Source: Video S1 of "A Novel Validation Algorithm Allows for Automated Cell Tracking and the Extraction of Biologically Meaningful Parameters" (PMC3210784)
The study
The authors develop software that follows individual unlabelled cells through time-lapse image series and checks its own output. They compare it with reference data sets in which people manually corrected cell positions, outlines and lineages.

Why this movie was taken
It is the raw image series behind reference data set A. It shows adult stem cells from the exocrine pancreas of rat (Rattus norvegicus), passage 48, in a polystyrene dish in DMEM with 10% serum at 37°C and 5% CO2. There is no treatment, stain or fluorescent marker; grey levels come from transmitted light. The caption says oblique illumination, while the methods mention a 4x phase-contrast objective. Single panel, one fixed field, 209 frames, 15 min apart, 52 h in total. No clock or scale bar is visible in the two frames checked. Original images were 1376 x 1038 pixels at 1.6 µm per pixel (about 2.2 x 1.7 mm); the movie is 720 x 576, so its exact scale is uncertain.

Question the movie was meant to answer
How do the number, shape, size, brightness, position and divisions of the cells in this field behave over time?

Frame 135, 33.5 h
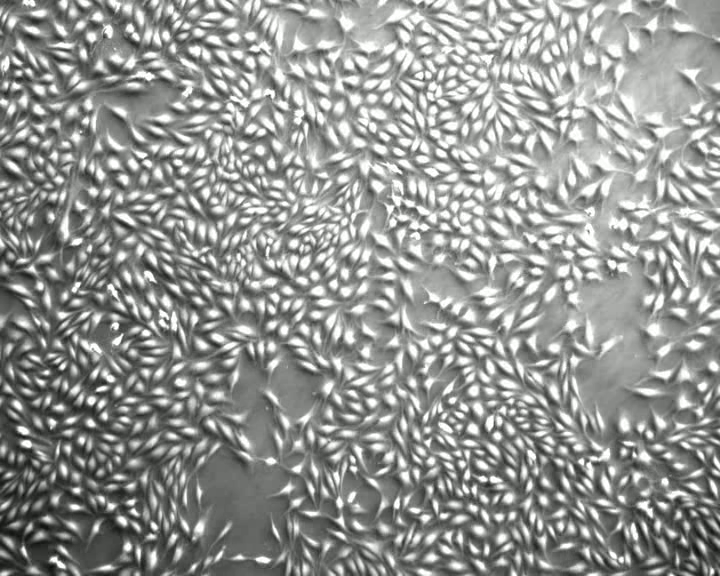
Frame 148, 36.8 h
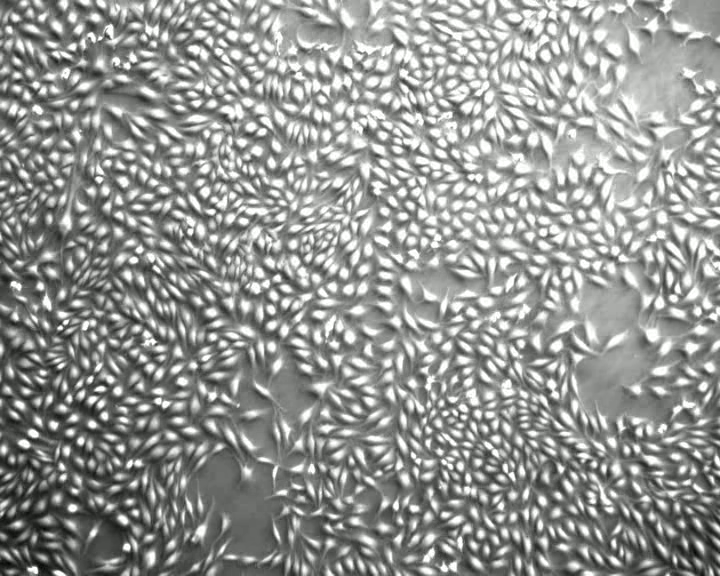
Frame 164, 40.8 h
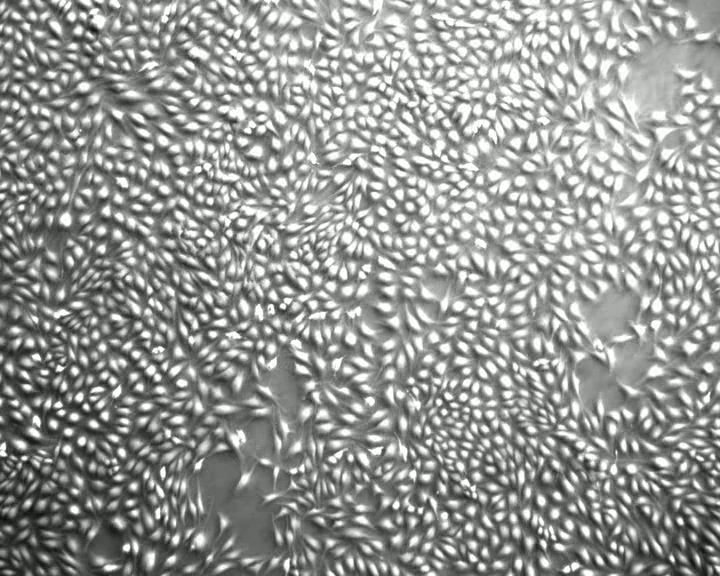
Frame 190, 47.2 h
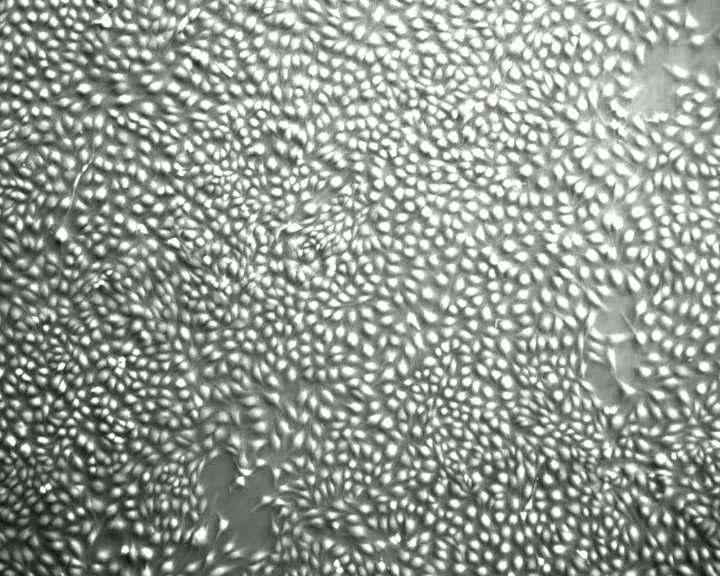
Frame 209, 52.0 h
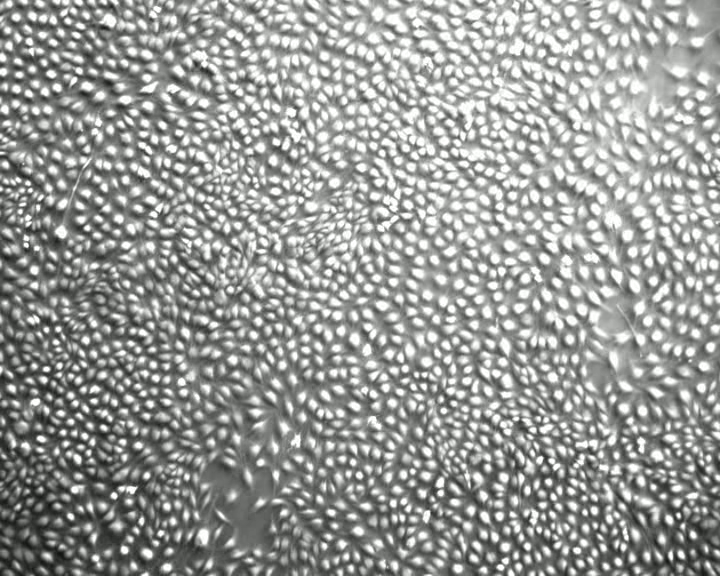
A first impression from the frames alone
Cells appear to overlap locally before the dish is full. Seen: from about 35.5 h the central cluster loses its clean mosaic and shows crossing outlines, wrinkled streaks and a ring-like outline (about 38.5 to 41.5 h), while bare dish is still open elsewhere. The texture persists to 52.0 h. Inference: the cells are piling up or wedging over one another, so local crowding outruns outward crawling. In a passage-48 line this could be a focus of reduced contact inhibition, as in transformation foci in other cultures, or simply the densest founder group being trapped. Oblique light cannot separate overlap from folded cell edges.

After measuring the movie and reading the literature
A crowded knot of small cells mid-dish
An untidy patch in the middle of a stem-cell dish is best read as neighbouring cells that divided and stayed put, becoming small and crowded; one similar patch appears in another movie of a much earlier passage, and cell overlap could not be tested with these images.

Whether cells overlap in this patch cannot be tested here: one transmitted-light plane with saturated cell bodies cannot count layers. What can be tested is where the texture comes from.

The patch is real. It is one dense area in the middle of the field, with texture 4.6 z above its density prediction at frame 144, or 2.3 z at frame 143 by a second detector, while about 6% of the dish was bare. The ring beside it is visible but its texture is not exceptional.

The onset is wrong. The site begins as a chain of about five to seven small cells, which divide as a group around frames 52-60. A second burst comes at frames 110-118. Texture is at its plateau by frame 120, 29.75 h, not 35.5 h, and persists to the end. Median cell area falls from 61 to 33 px between frames 112 and 120, and is then close to equally dense groups elsewhere. Most cells look separate in close-up.

I therefore favour neighbours that divided within a few hours and did not spread (65%). Three results limit this. Synchrony at the patch was only at the 90th percentile of the field. After density, cell area and spacing were fitted, the patch still had a positive texture residual in 7 of 8 frames, although it was below 2 z in 6 of 8. Kinship was judged by eye. Real overlap stays at 25% as the main cause.

A transformed focus is unsupported but not excluded. The texture arose before the 36 h that the paper uses as the onset of contact inhibition. In Video S5, stated to be passage 31, one group divides at frames 330-340 beside open dish and becomes a similar streaky patch, with residual 1.0 z at frame 350. That patch was picked by eye: 1 of 4 other movies. S9, from the same dish, showed no clear match, and S2 and S3 were not a fair test.

The source paper's Fig. 6 shows the patch at 31 h without comment. It reports smaller cells and longer cycles at higher density and symmetric siblings. Cousin correlations in cycle length are known in other cells (PMC7018508). What remains new is the history of one local patch and one like it. Interest is low.

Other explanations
1. Real overlap or wedging of cell bodies or processes, without altered growth control: about 25% as main cause, and it may add to the best explanation. For: crossing thin streaks and dim bodies at the ring; leftover patch texture, z 2.7 at frame 209. Against: most patch bodies look separate (20 for comparison region); area matches density. Untested directly.
2. Transformed focus or reduced contact inhibition: about 3%. For: late passage; PMC2009414 reports rat embryo cells transforming at passages 42-50. Against: texture arose by frame 120, before the paper's 36 h onset of contact inhibition; a like patch at passage 31, n=1; patch count rose only from 33 to 40 per 55 px box over frames 144-208. Growth control was not tested, so it is not excluded.
3. Heritably small subclone: about 5%. For: small bodies from frame 1; area rank 0.08 and 0.12 against density-matched groups at frames 120 and 150. Against: ranks 0.15-0.83 at most other times with enough matches.
4. Focus, compression or saturation artefact: about 2%. Against: local, persistent, made of visible cells.

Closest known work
PMC3210784 (opened): nearest. Same movie, smaller cells at higher density, longer cycles at higher density, symmetric siblings. It averages over the field. Left as new: only the location and history of one local patch, plus one like it in S5.
PMC7018508 (opened in part): cycle lengths correlate out to second cousins, explained by inherited size and cycle speed, in neuroblastoma and mouse embryonic stem cells. Same principle for kin dividing at similar times; no crowding patch.
PMC2009414 (opened in part): spontaneous transformation of rat embryo cultures, judged by soft agar and tumours. Bears only on rival 2.
PMC12284375 (abstract only): cell size falls during contact inhibition in epithelial cells.

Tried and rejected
Exceptional synchrony: autocorrelation 0.40 at lag 57-58 frames, 90th percentile against a 95th-percentile value of 0.48. Intrinsically small cells: apparent in a check, mostly gone with better matching. Peak-brightness variation as an overlap index: no consistent excess, never validated, so no evidence of absence. Fading texture after frame 156: seen in a check, contradicted at frame 209 in a check, dropped. Full explanation by density and cell size: residual positive in 7 of 8 frames, so narrowed. Cell counts at frame 143 vary with detector (2193, 1743, 1660), so only relative comparisons are used.

